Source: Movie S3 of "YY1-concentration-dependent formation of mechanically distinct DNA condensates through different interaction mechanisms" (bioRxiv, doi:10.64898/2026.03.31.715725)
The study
The authors use purified human YY1 and single-molecule DNA curtains (lambda phage DNA, about 48.5 kb, tethered at one end to a lipid bilayer in a flowcell) to study how YY1 and DNA assemble at different YY1 concentrations. There are no cells.

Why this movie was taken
To look at the DNA and the protein inside an assembly (condensate) containing both. The condition is probably 100 nM wild-type YY1, as in the accompanying text. Green is DNA, stained with YOYO-1; magenta is YY1 labelled with quantum dots. Labelling is sparse, so only some YY1 molecules are visible. Imaging is by total internal reflection fluorescence. Single merged panel; the black square probably marks a fixed region for measuring intensity (not stated for the movie). The printed clock runs from 0 to 178 s over 90 frames, about 2 s apart. No scale bar; whether buffer is flowing during filming is not stated.

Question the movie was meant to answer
How do the DNA and the labelled YY1 each behave over time within the assembly?

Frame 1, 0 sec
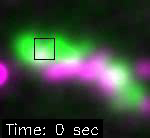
The assembly here is built from only two components, lambda DNA stained with YOYO-1 and purified human YY1, a small fraction of which carries quantum dots. YY1 grips DNA through four C2H2 zinc fingers, preferring a short CCAT-containing motif, and self-associates through its OPB domain and its zinc fingers (PMC8996997). In cells this pairing was proposed to hold enhancers to promoters, although acute YY1 loss altered only about 1% of loops in mouse stem cells (PMC9729117). On a 48.5 kb molecule, many bound YY1s that also hold one another can bridge distant segments. In the paper's Movie S1 neighbouring DNAs gather into similar bent assemblies, so this one may contain several. The movie asks whether DNA and YY1 share the same mobility inside it.

At the start the condensate has already formed. It is elongated and bent rather than round, so it has not relaxed into a single droplet, perhaps because tethers or bridges hold it extended. DNA is concentrated in a large lobe at one end and a smaller one at the other, with fainter DNA continuing between them. Labelled YY1 follows the same bend but lies mostly along one side. A constant offset between the two channels could produce that, so exact overlap is uncertain. Unlabelled YY1 could be anywhere. Separate YY1 spots nearby lack visible DNA and are probably stuck to the surface. One frame cannot reveal mobility.

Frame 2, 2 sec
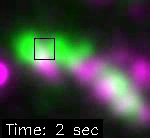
Labelled YY1 rearranges within two seconds while most of the DNA keeps its layout, the first hint that the two partners may differ in mobility. The nearly continuous YY1 stretch between the DNA lobes has split into separate patches: one at the edge of the large lobe, one midway and one beside the smaller lobe. YY1 signal also now overlaps the far end of the smaller lobe, where DNA previously appeared almost alone. The large DNA lobe holds its place and outline; the smaller one swings sideways by more than a third of its width, so its DNA is not rigidly fixed and could carry some YY1 with it.

YY1 may be hopping between DNA sites, sliding, or being carried by moving DNA segments. However, quantum dots blink on this timescale, and one pair of frames cannot separate blinking from movement or exchange. Of the isolated YY1 spots, one stays put, consistent with surface sticking, whereas another brightens, which could be blinking or a new arrival.

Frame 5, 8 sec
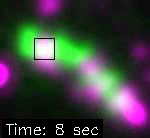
Labelled YY1 keeps redistributing within the assembly, while DNA in the large lobe stays in place apart from tilting by about 14 degrees, strengthening the hint that the two differ in mobility. At the far tip, YY1 signal builds through every frame until it is the strongest patch there, too steady a trend for one blinking quantum dot. YY1 beside the smaller lobe comes to overlap its DNA by 4 s, then leaves only fainter signal by 8 s. Patches may be passing along the assembly, but arrival from solution or several dots switching on would look similar. In the large lobe, YY1 dims by about 40% at 6 s and doubles by 8 s, a swing that the modest tilt alone is unlikely to produce but blinking could.

The smaller lobe's DNA is not static: it shortens and shifts toward the large lobe, so DNA there is probably less tightly bridged, and its motion may carry some bound YY1. The isolated YY1 spot that had brightened has faded, so it was not stably stuck.

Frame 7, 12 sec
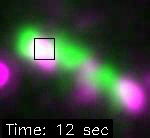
Labelled YY1 at the far tip now shifts back and forth instead of continuing to accumulate. Its patch shrinks to the outermost end by 10 s, then by 12 s lies closer to the smaller lobe and overlaps the edge of its DNA. The earlier build-up was therefore probably a fluctuation, not steady one-way recruitment. A thin, mobile DNA end carrying bound YY1 could swing this way, as could YY1 moving between sites, or neighbouring dots blinking out of step.

YY1 overlap with the smaller lobe's core fades while its DNA stays, so the label there can change without the DNA leaving. That DNA stretches toward the tip at 10 s and looks more compact at 12 s, suggesting flexible motion rather than progressive retraction. The large lobe's DNA barely moves, and YY1 persists within it, spreading slightly toward its outer end. Two isolated YY1 spots vanish, by unbinding or blinking, while a third remains fixed.

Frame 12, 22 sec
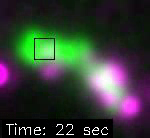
Labelled YY1 is lost from the large lobe while the DNA beneath it stays, the clearest sign so far that the two behave independently. YY1 there is still strong at 14 s, drops by 40% in one 2 s step and stays low through 22 s, with only a faint patch at the lobe's margin, while DNA signal in the same place changes by only a few percent. Labelled YY1 may have unbound or moved away, but a few dots going dark together would give the same abrupt step, and unlabelled YY1 could still be holding the DNA.

At the other end, YY1 does the opposite. The tip patch draws in against the smaller lobe by 16 s, YY1 flanks that lobe's DNA on both sides by 18 to 20 s, and by 22 s it overlaps the core it had left, with a separate compact patch at the tip. Part of this is DNA motion, since the lobe itself shifts and stretches toward the tip. DNA continues to link the two lobes, supporting a flexible connection, while the large lobe's inner end only tilts slightly.

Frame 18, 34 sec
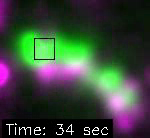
Labelled YY1 comes and goes at several places while the DNA keeps its two-lobed layout, so the contrast in behaviour holds. YY1 reappears in the large lobe's core at 24 s, fades by 30 s, returns at 32 s and is low again by 34 s, showing that the earlier loss was reversible: rebinding or blinking fits better than permanent departure or bleaching. At 24 s it also leaves the smaller lobe's core and appears between the lobes, strengthens there at 26 s, and is nearly gone by 30 s. Movement along the DNA is possible, but no single patch can be traced. The patch at the large lobe's margin persists throughout and by 34 s joins another along that edge, so some YY1 is probably held longer.

The smaller lobe's DNA rounds up by 26 s, and a second, fainter DNA mass becomes distinct near the tip from about 30 s, flanked by YY1. This supports the guess that tip YY1 sits on thin, mobile DNA. Blurred rings appearing briefly nearby are probably out-of-focus labelled YY1 in solution, a possible source for exchange.

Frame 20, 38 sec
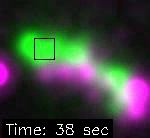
Labelled YY1 surges at the far tip while DNA in the large lobe stays in place. At 36 s a broad YY1 signal covers the faint tip DNA and reaches the smaller lobe. By 38 s it has become a compact, intense patch on the outer side, overlapping DNA only at its inner edge. Such a large rise in 2 s suggests several labelled molecules, perhaps a YY1 cluster captured from solution. YY1 already there moving closer to the surface, where TIRF excites it more strongly, could look the same, as could several dots switching on.

The smaller lobe's DNA stretches toward the tip, and the YY1 patch shifts outward more than this DNA does, so the two do not move as one body. The gap between them is less certain: YY1 also lies to the same side of the DNA along the large lobe, as a constant offset between channels would cause, and allowing for it would put this patch on the tip DNA.

YY1 along the large lobe's margin dims at 36 s, then recovers with its strongest patch nearer the inner end. This weakens the earlier suggestion that YY1 is held longer there. YY1 overlap in the lobe's core fades again.

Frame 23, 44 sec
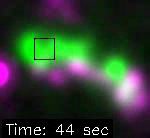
YY1 moves inward at the tip within 2 s, while the smaller lobe's DNA shifts much less. By 40 s the intense YY1 patch has shrunk by nearly a third and lies over the tip DNA, and the two stay overlapped through 44 s. The DNA there is no brighter than at 38 s and dims by about a tenth, so the returning YY1 brings no visible condensation of loose DNA. The YY1 surge was not retained in full, whether through unbinding, moving away from the surface or blinking.

The smaller lobe's DNA recoils from its stretched state, shifts toward the large lobe at 42 s, then rounds up at 44 s, again reversible flexing. YY1 strengthens beside it at 42 s and is mostly gone by 44 s, when a patch sits at the large lobe's inner end. That could be transfer along the DNA, but the path is not resolved.

YY1 returns to the large lobe's core only at 40 s, while its DNA keeps its place apart from tilting of the lobe by about 10 degrees. The lasting contrast remains mobile YY1 label on steadier DNA.

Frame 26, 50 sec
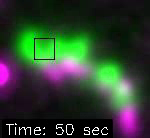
Labelled YY1 thins over the tip DNA and reappears at its outer end, so the close overlap at 44 s did not lock the two together. YY1 still covers that DNA at 46 s, with a faint tail reaching outward. By 48 s most of the overlap has gone, and a separate YY1 patch sits just past the DNA, becoming compact and brighter at 50 s. The label may have moved outward along DNA, but unbinding or blinking at one site and arrival at another would look the same. A constant offset between channels could account for part of the gap.

The tip DNA stays behind as an extended strand joined to the smaller lobe, about as bright as at 44 s, so the departing label leaves its DNA behind. The smaller lobe drifts gradually toward the large lobe, its DNA still flexible.

YY1 spreads into a band along the large lobe's margin at 46 s, then gathers toward its inner end by 50 s. The lobe's DNA only changes tilt, and its core stays almost free of label.

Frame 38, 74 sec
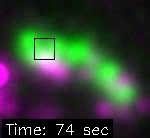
Labelled YY1 surges over the tip DNA again and is largely lost again, so its exchange or movement there appears to be recurrent. The outer patch dims and spreads through 62 s. By 66 s intense YY1 covers the tip DNA and trails beyond it, and by 70 s only a small spot and an outer patch remain. Capture from solution followed by release would fit, as would a labelled, flexible end passing close to the surface, or dots blinking together.

By 74 s the tip DNA is compact and bright with little label. This weakens the idea that the visible YY1 bursts condense it, though unlabelled YY1 could still do so. The smaller lobe's DNA repeatedly stretches toward the tip and rounds up.

YY1 fades from the large lobe's inner end by 62 s, while a neighbouring margin patch persists, then strengthens and spreads into the core by 74 s. The DNA there mostly holds its place, with its inner end bending toward the smaller lobe.

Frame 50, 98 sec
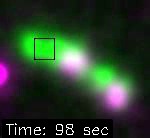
A labelled YY1 patch now relocates along the large lobe while the DNA core beneath stays put, the best sign so far that YY1 can change position on a steadier DNA scaffold. YY1 leaves the core by 78 s, and the margin patch shifts to the inner end by 82 s. It lingers beside the DNA there, dims at 90 s, then strengthens at 94 s with a tail reaching toward blurred YY1 outside the assembly. By 98 s intense label overlaps the inner-end DNA as the whole lobe tilts toward the smaller lobe. Sliding or hopping could explain the relocation, and capture from solution the final rise, but dots switching on and off in turn remain possible.

At the tip, an outer YY1 patch lingers past the DNA from 76 to 90 s, label returns over the DNA from about 86 s, and a compact patch brightens there at 98 s. The fixed surface spot is no brighter then than at 94 s, arguing against a general illumination change. The smaller lobe's DNA stays mostly compact from 82 s, with the flexible tip DNA shifting around it.

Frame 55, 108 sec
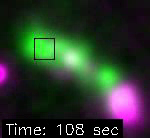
The tip gains a large amount of YY1 that first appears beyond it, good but not decisive support for capture from solution. The brightening at 98 s fades by 102 s and partly recovers at 104 s, while diffuse label builds beyond the tip. At 106 s that label is a distinct, intense body with little visible DNA, lying against the dimmed tip patch, and by 108 s one large YY1 mass covers the tip. The inward order suggests that a YY1 cluster docked there, but a cluster already held on flexible DNA could have swung in, and separate dots switching on in turn could mimic it. Contact need not mean stable binding. The fixed surface spot does not brighten.

The large lobe tilts further, so the assembly straightens into one diagonal line, and DNA at its outer end dims by about a quarter at 102 s, perhaps lifting from the surface. Label now lies along the DNA axis and almost disappears from the margin. A constant offset between channels would do this too, because in this orientation it runs along the DNA. YY1 at the inner end flares at 102 s and dims without leaving, as blinking or rapid exchange would produce, and faint label returns to the core. The smaller lobe's DNA stays compact and does not visibly spread into the new YY1 mass.

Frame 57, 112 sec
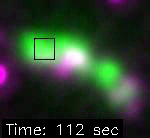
The YY1 mass at the tip was not retained: about half of its label is lost by 110 s and two thirds by 112 s, when only faint patches remain, on and beyond dim tip DNA. The docking inferred at 108 s was therefore brief at most, as expected for a weakly held YY1 cluster that detaches, though a labelled end swinging away from the surface would also dim. The smaller lobe's DNA stretches toward the tip at 110 s and rounds up again at 112 s, so it outlasts the YY1 burst without lasting compaction.

As the tip loses label, YY1 appears briefly on the smaller lobe's inner side at 110 s, then is gone as YY1 at the large lobe's inner end becomes intense, with a tail along the DNA margin. That order could suggest inward transfer along DNA, but the inner end was already brightening at 110 s, so separate binding or blinking is equally plausible. The large lobe's DNA core stays bright, while the lobe swings back by about 10 degrees from its straightened state.

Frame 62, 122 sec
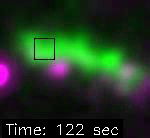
Labelled YY1 visits the large lobe's DNA core and leaves again within about 6 s, while the core DNA changes by only about a tenth, a clear case of label turning over on a steadier scaffold. YY1 at the inner end drops sharply by 114 s and is gone by 118 s. Meanwhile core label rises at 116 s, peaks at 118 s, retreats to the core's outer edge at 120 s and has nearly vanished by 122 s. Transfer from the inner end would fit this order, but both patches coexist at 116 s, so binding from solution followed by release, or separate dots blinking, fits too.

The DNA beyond the core is flexible: the inner end lengthens, and the smaller lobe swings sideways until the two nearly join in a straighter line. With the large lobe level again, the YY1 patch at its margin ends up compact with little DNA beneath it. Thin DNA or surface sticking could explain that, but so could a constant offset between channels, which would hide real overlap with the lobe. Tip DNA keeps only faint label, with diffuse YY1 lingering beyond it but no new surge.

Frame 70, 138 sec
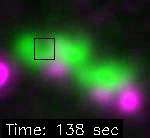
Labelled YY1 surges at the tip again, and once more its overlap with DNA is brief. Diffuse YY1 beyond the tip strengthens by 128 s, reaches the tip DNA by 130 s and weakens at 132 s. Intense label covers that DNA at 136 s, but by 138 s sits mostly beyond it as a compact patch. Repeated capture and release of a YY1 cluster fits, as does YY1 held on flexible DNA swinging in and out of the TIRF field, and a constant offset between channels could exaggerate the final gap. The smaller lobe swings sideways toward this YY1 and elongates by 138 s, apparently taking in the tip DNA, so bridging may have pulled them together, or the flexible DNA simply moved.

YY1 revisits the large lobe's core at 128 to 130 s and again at 134 s, and lies nearer the inner end by 138 s. DNA in the core dims by almost a fifth at 132 s and remains lower, leaving it darker than the flanks. The lobe holds its position, but its DNA probably shifts internally or away from the surface; gradual bleaching alone would not give so abrupt a step.

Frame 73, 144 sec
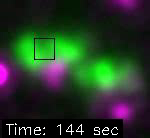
Labelled YY1 separates from the tip while the DNA stays behind, so this surge also ends without lasting capture. The tip patch dims at 140 s as label spreads over the smaller lobe's outer edge, swings back toward the DNA at 142 s, then by 144 s lies more than a lobe's width from it as a smaller, dimmer spot. That final gap is larger than a constant channel offset would explain. This in-and-out motion fits a YY1 cluster loosely held on DNA too thin to see, or one drifting free. Another YY1 body appears away from the DNA at 142 s, so labelled YY1 is present nearby.

The smaller lobe's DNA rounds up by 142 s, leaving fainter DNA on either side, including toward the tip. Its apparent merger with the tip DNA at 138 s was therefore reversible, which argues against stable bridging.

In the large lobe, YY1 overlaps the DNA between core and inner end at 140 to 142 s and is nearly gone by 144 s, while the margin patch persists and extends away from the DNA. The DNA keeps its two bright flanks, and its inner end draws back slightly.

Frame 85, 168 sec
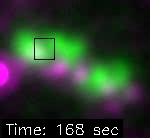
Labelled YY1 turns over across the whole assembly while the large lobe's DNA keeps its two-flanked layout, so the contrast in mobility persists late in the movie. YY1 spreads from the margin into the core by 152 s, shifts to the core's outer side at 154 to 156 s, is nearly gone by 164 s and partly returns by 168 s. The margin patch also dims and recovers, so stable surface sticking alone does not explain it, though blinking could.

Toward the smaller lobe, YY1 appears between the lobes at 152 s, intensifies there at 156 s, spreads over the smaller lobe itself at 158 s, then lies along its outer edge at 160 to 164 s. That order resembles transfer along the DNA, but the patch between the lobes persists, weakened, and two further patches appear at the outer edge at 160 s, so capture from solution fits as well. Not every nearby body binds: one passes the assembly from 148 to 154 s without joining it. By 168 s most of the label has faded. The smaller lobe again shows two adjoining DNA masses, perhaps its core and the tip DNA becoming distinct once more, which indicates flexibility rather than lasting compaction.

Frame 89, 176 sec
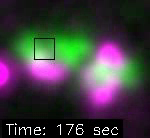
Labelled YY1 surges around the smaller lobe, now from both sides, without drawing its DNA together. Label at the lobe's outer edge strengthens by 172 s while diffuse YY1 lies beyond it. By 174 s that patch is intense, and a second has appeared on the opposite side, near the gap between the two DNA masses. By 176 s the first lies mostly beyond the DNA, and the second, now larger, has moved outward from the gap, as a passing body would. Near-simultaneous appearance, with diffuse label nearby, favours YY1 arriving from solution, though labelled DNA moving toward the surface or dots switching on could contribute. The two DNA masses had already moved about a fifth further apart by 172 s and hold roughly that spacing through the surge, so visible YY1 again does not predict compaction.

In the large lobe, YY1 brightens in the core at 172 s, then weakens toward its edge as the margin patch becomes intense by 176 s, perhaps a short shift outward. The DNA stays in place, but its outer flank dims while the inner one stays bright, so local DNA movement fits better than uniform bleaching. The fixed surface spot changes little.

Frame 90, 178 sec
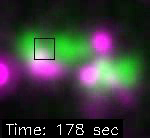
Labelled YY1 pulls away from the smaller lobe within 2 s while its DNA remains, so the last surge, like the earlier ones, is not stably retained. The patch near the gap between the DNA masses becomes smaller and now lies clear of visible DNA. It continues in the same direction and by about the same distance as in the previous step, so it is probably a YY1 body passing by, not one that was captured. The patch on the opposite side has faded to diffuse signal. YY1 brightens at the lobe's inner edge, where faint label already sat; rearrangement, new binding or blinking could each explain this. The two DNA masses draw slightly closer and the outer one brightens, again reversible flexing.

The large lobe keeps its two DNA flanks, with YY1 still along its margin and faintly in the core.

Over the whole movie, labelled YY1 redistributes within seconds on a DNA scaffold that is steadier in the large lobe but flexible toward the tip. In the large lobe's core, label changes by about 30% of its mean per 2 s step, DNA by about 4%, though DNA there sits near the display ceiling early on. This favours a dynamic assembly, probably held by many short-lived YY1 contacts, although sparse, blinking labels cannot separate exchange from internal movement.

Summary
Purified YY1 binds DNA through its zinc fingers and self-associates (PMC8996997), so many weak contacts can gather lambda DNA into a condensate. It had already formed at 0 s, as a bent, elongated assembly with DNA in a large and a smaller lobe. The large lobe's DNA held its position for 178 s, although the lobe rocked by up to about 25 degrees, most at 100–106 s when the assembly straightened, and its core dimmed by almost a fifth at 132 s. The smaller lobe and tip DNA stretched, swung and rounded up repeatedly, merging at 138 s and showing two adjoining masses again by 168 s.

Labelled YY1 changed within single 2 s steps. In the large lobe's core it dropped at 14 to 16 s, returned at 24 and 32 s, and visited again at 116 to 122 s. Label at the tip was high early (to about 24 s), peaked at 36–38, 66, 108 and 138 s, with a smaller rise at 98 s, and each time faded or moved off within seconds. A further surge around the smaller lobe, at 174 to 176 s, was receding by 178 s. Probably many short-lived YY1 contacts together maintain the assembly.

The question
The movie answers this partly. Labelled YY1 is clearly more changeable than DNA: in the large lobe, the DNA pattern stays highly similar (correlation 0.97 after 2 s, 0.91 after 80 s), whereas the YY1 pattern falls from 0.90 to 0.53. A second assembly, in Movie S4 (condition not known to me), shows the same contrast. Early clipping of the brightest DNA may hide small changes. DNA is not static, because the smaller lobe and tip reshape throughout. The contrast is therefore fast-changing YY1 on a longer-lasting, locally flexible DNA scaffold.

What the YY1 changes mean remains open. Exchange with solution, movement along DNA, quantum-dot blinking and motion through the TIRF field can look alike, and unlabelled YY1 is invisible. Core label loses about half its correlation in 6 s, faster than the roughly 13 s YY1 residence time in mouse stem-cell nuclei (PMC9729117), so unbinding need not be the only cause.

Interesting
YY1 bursts recur at the flexible tip, sometimes after label gathers beyond it (104–108 and 128–136 s). YY1 clusters may dock briefly on exposed DNA, but others simply pass by (148–154 and 174–178 s). Confidence is moderate to low. Washing out free YY1 should stop the bursts if they come from solution, and two-colour, non-blinking labels would test whether clusters arrive together.

Labelled YY1 often lies to one side of the DNA. A constant offset between channels, roughly half a lobe's width, is the likeliest cause: the YY1 pattern matches the DNA better when moved by one fixed displacement, the same direction works in Movie S4, and the side-on gap shrinks when the lobe tilts along that direction. Most apparent gaps between YY1 and DNA are therefore unreliable, though the spots at 144 and 178 s lie too far off to be explained this way. Confidence is fairly high; two-colour alignment beads would settle it.

Visible YY1 does not predict compaction: tip DNA is compact with little label at 74 s, the smaller lobe's two masses keep their spacing through the 174–176 s surge, and frame-to-frame changes in label and DNA spread are not correlated. Unlabelled YY1 may dominate bridging. Confidence is moderate. Dense labelling, with self-association mutants, would test this.

